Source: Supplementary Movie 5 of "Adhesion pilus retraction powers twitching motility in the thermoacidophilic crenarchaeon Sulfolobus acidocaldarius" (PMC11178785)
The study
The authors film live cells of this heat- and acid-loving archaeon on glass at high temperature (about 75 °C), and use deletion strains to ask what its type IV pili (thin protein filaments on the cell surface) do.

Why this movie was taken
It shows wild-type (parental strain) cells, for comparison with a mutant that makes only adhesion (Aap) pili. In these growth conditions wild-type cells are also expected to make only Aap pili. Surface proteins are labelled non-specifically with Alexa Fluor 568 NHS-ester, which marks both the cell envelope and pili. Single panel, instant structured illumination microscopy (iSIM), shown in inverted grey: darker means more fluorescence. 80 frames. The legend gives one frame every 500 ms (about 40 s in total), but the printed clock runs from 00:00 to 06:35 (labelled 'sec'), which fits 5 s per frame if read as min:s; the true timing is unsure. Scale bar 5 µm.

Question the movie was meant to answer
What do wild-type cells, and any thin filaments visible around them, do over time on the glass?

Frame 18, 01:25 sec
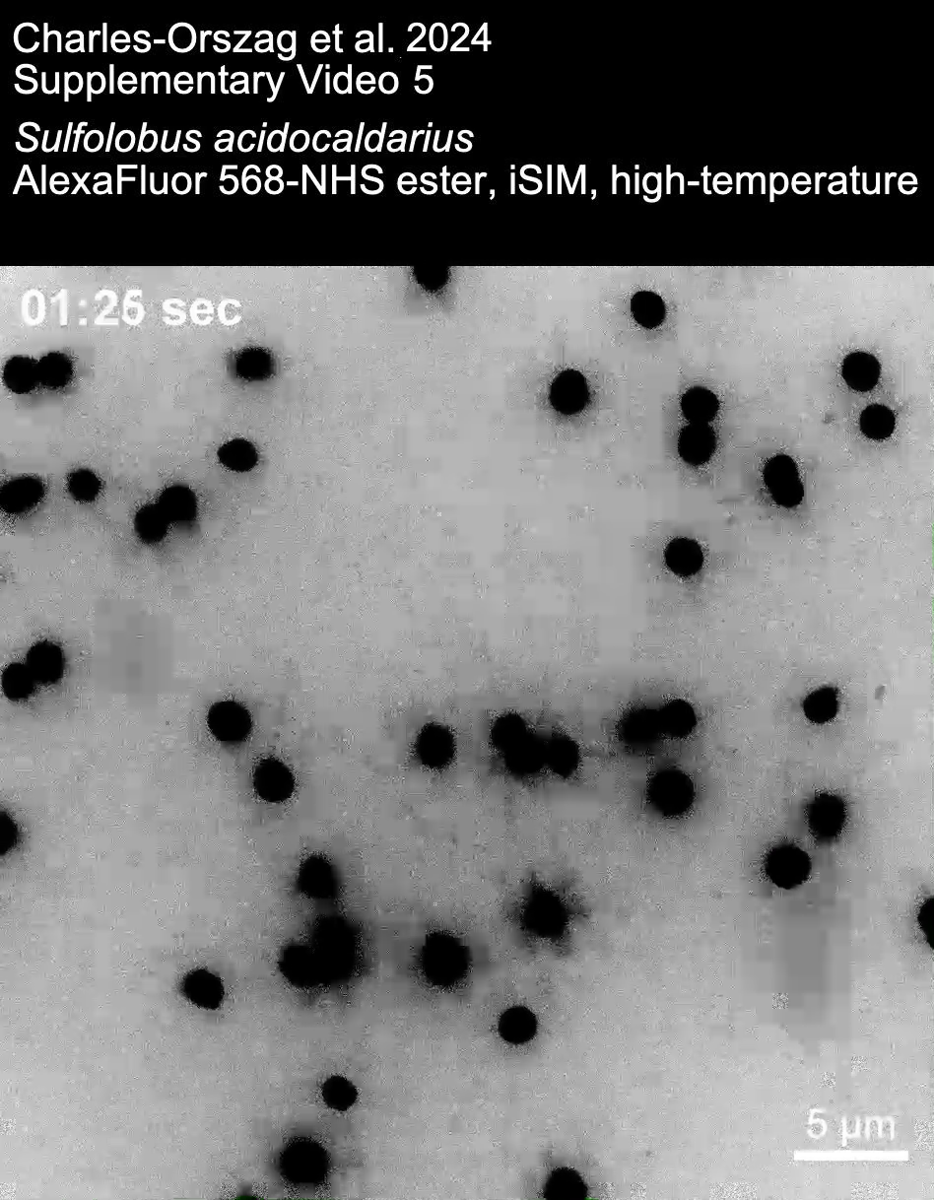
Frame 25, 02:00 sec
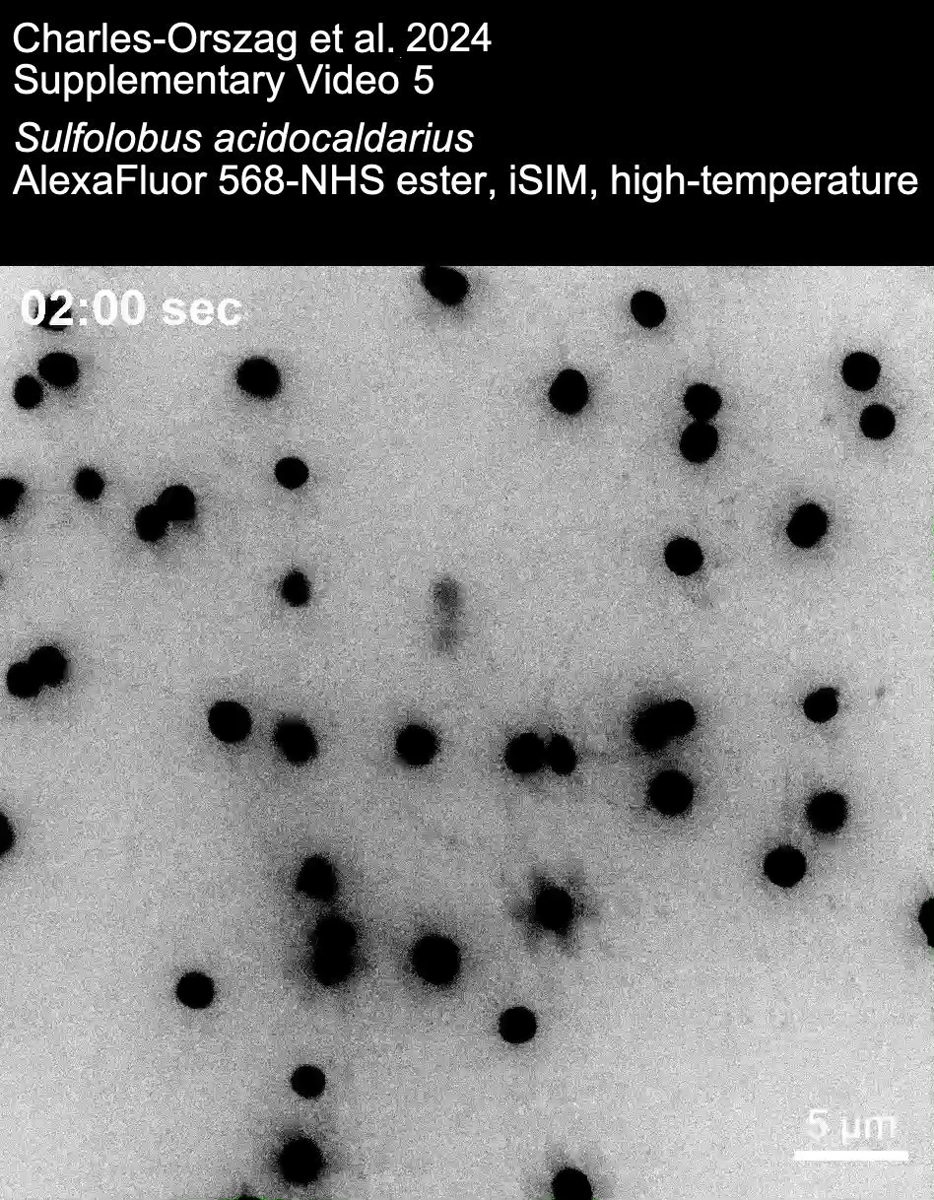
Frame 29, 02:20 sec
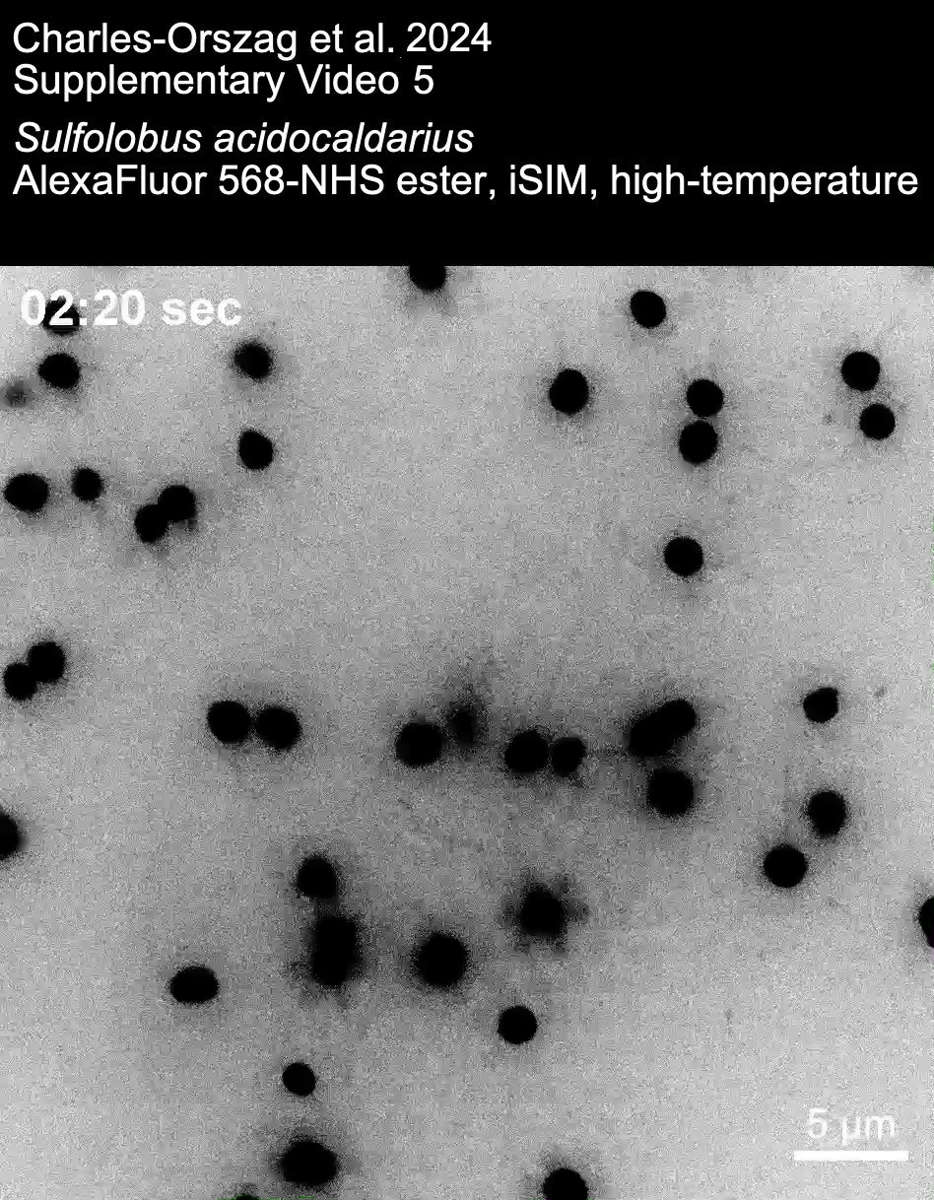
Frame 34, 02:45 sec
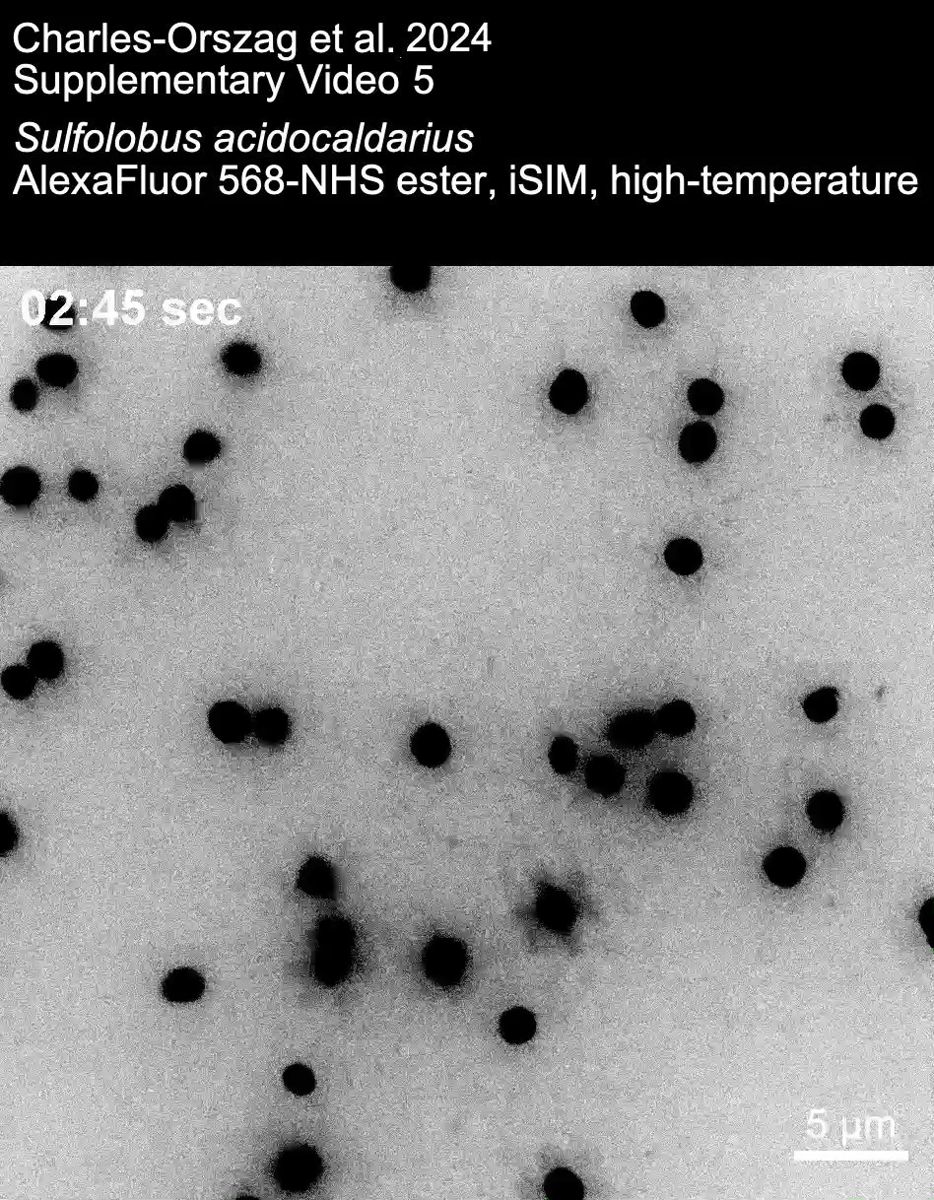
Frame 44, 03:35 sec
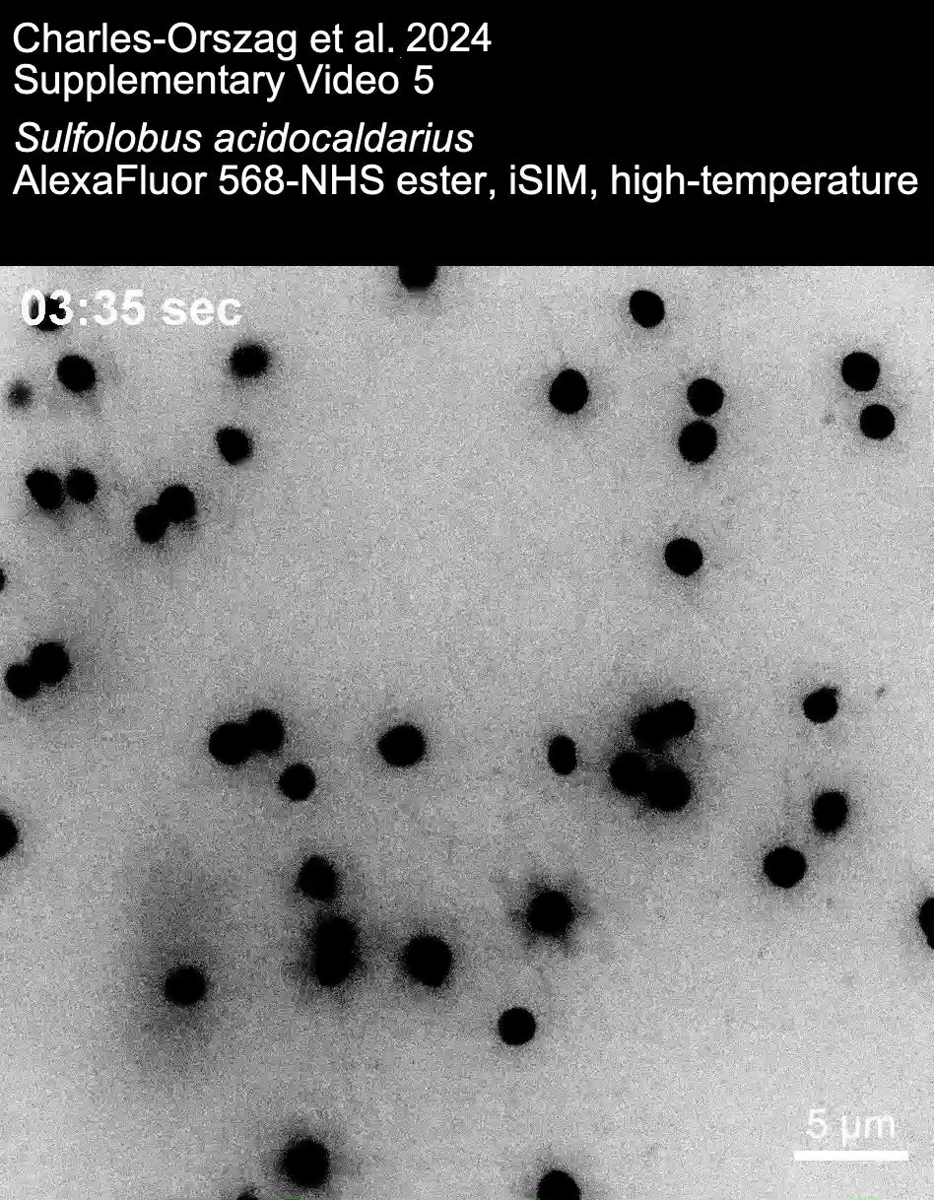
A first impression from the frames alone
Loosely held cells rock almost only across the drift axis, like pendulums on upstream tethers. Seen: after jumping about 1 µm in the drift direction, the lone cell wanders about 1-1.3 µm sideways for the rest of the movie but changes little along the drift (about 0.1-0.2 µm by eye). The row's middle cell ranges about 2 µm sideways and only about 0.3 µm along the drift. Their swings do not look synchronous, and neighbours stay fixed, so stage jitter is unlikely. Inference: each cell may hang on one nearly inextensible tether kept taut by the current. That would explain much of the 'rocking' without retraction and turn the current into a gauge of tether length. The notes record the rocking but not this shared anisotropy. For the row cell, an alternative is sliding along a transverse filament or between two lateral anchors.

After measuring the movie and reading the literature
Loosely held cells swing across the current
Eight loosely attached Sulfolobus cells in this movie swing from side to side across the liquid current, along paths that bend as if each hung on an upstream leash, so some of their rocking may be passive; no leash was seen and no still-water control exists.

Three things are missing first: no still-water movie, no pilus-less strain on iSIM, and no visible leash. The geometry is therefore seen; the cause is inferred.

Seen: eight of eight swinging wild-type cells move 2.7-5.7 times further across the current than along it, while stuck neighbours stay within 0.01-0.03 µm. Swings are uncorrelated (mean r = -0.03), so neither the stage nor a shared wobble of the current moves them. The reader's four cells are confirmed. The rule is not universal: three right-hand cells step mainly along the drift axis, two of them upstream, and one further cell rocks more along it.

A leash predicts an arc with its apex downstream. Drift is upward (13 of 19 linked triplets, 1 downward, 5 doubtful), and the apex is at the top in eight of eight cells, with intervals excluding zero in five. The row's middle cell is close to straight and may sit on a transverse filament instead.

Other fields offer an unplanned rotation of the flow. In Movie 2, three of six tracked cells swing along 41-45° while drifters cross to the lower right. In Movie 7, two of two swing along 72-76° while drifters go left. Apices are downstream in five of five, beyond two standard errors in three. Movie 2's freely moving cell does not share the axis. Movie 3's drift is undefined; Movies 9 and 10 could not test it. In total the sign is right in 13 of 13 cells in three movies, clearly in eight.

Inferred: heat-driven swinging against drag. Wider swings persist longer among the eight (rank correlation 0.81), but adding two narrow-swinging cells weakens this to 0.48, p=0.16. Variance divided by arc radius should be constant and instead varies about thirteenfold, so the proposed gauge of tether length or drag is not shown. The fitted diffusion is plausible at the Methods' two frames per second, so the printed clock probably reads ten times too long.

Not excluded: slow components suggest extra activity, and a Movie 7 cell swings while advancing against the drift at 0.33 µm/s, near the paper's retraction speed of 0.3 µm/s. The attachment could be a pilus, archaellum or thread, single or multiple.

The source mentions tethered cells and convection separately; Supplementary Fig. 2's images were not opened. The nearest opened physics is a tethered rod in shear. This is a new case of known physics, and a caution that sideways rocking alone does not show retraction.

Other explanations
1. Two lateral anchors or sliding on a transverse filament: about 15% overall, about 35-40% for the row's middle cell, whose path is consistent with straight. A slack line bowed by flow gives the same arc sign, so the arc does not exclude it. Against: all swingers in a field would need filaments lying across that field's flow.
2. Pilus retraction/extension as the main cause of the swings: about 7%. It gives no reason for a common cross-flow axis or downstream apex. For a contribution: slow components, and a Movie 7 cell that swings while advancing 0.33 µm/s to the right against leftward drift.
3. Wobbling flow direction: about 2%; mean correlation -0.03, although slow or local wobble is not excluded.
4. Stage, scan or compression artefact: about 1%; fixed neighbours stay within 0.01-0.03 µm and the axis differs between movies.

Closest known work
Nearest opened: PMC5746567, a surface-tethered M13 rod whose Brownian motion in shear serves as a wall-shear gauge. Same physics; an engineered rod, no cells. PMC11178785 (source, opened): tethering and convection reported separately, swing direction not linked to flow. PMC6581867 (opened): Caulobacter moving against flow by Tad pili at about 300 nm/s; resembles the Movie 7 upstream walker. PMC3683016 (opened, keyword search with no match): E. coli held by type 1 pili in flow. Abstract only: PMC5491521 (confined Brownian motion of bacteria on several tethers), PMC12377632 (flow-stretched tethered DNA). LEFT AS NEW, within a limited search: the cross-flow, downstream-apex swing in live Sulfolobus cells (13 cells, 3 movies).

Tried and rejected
A check's scales for other movies were wrong; replaced by hand-set scales of about 22 px/µm (assumed for Movies 9 and 10). Tether/drag gauge: variance/radius varies about 13-fold, so a drag of about 0.1 pN is order of magnitude only. Amplitude-persistence relation fails to reach significance with all 10 cells. Swingers (830,550) and (85,223) had negative but inconclusive curvature. Co-moving averages showed no upstream filament; the one short filament, at (567,131), points downstream. Movie 7 walker: swing width did not shrink with advance (0.35, 0.12, 0.34 µm), and its whole-track quadratic has the opposite sign (+1.205), dominated by its walk; the differenced fit was used. Movie 2: the moving cell (240,403) has near-isotropic steps (ratio 1.6, axis -26±40°), and two near-fixed cells give no common axis.

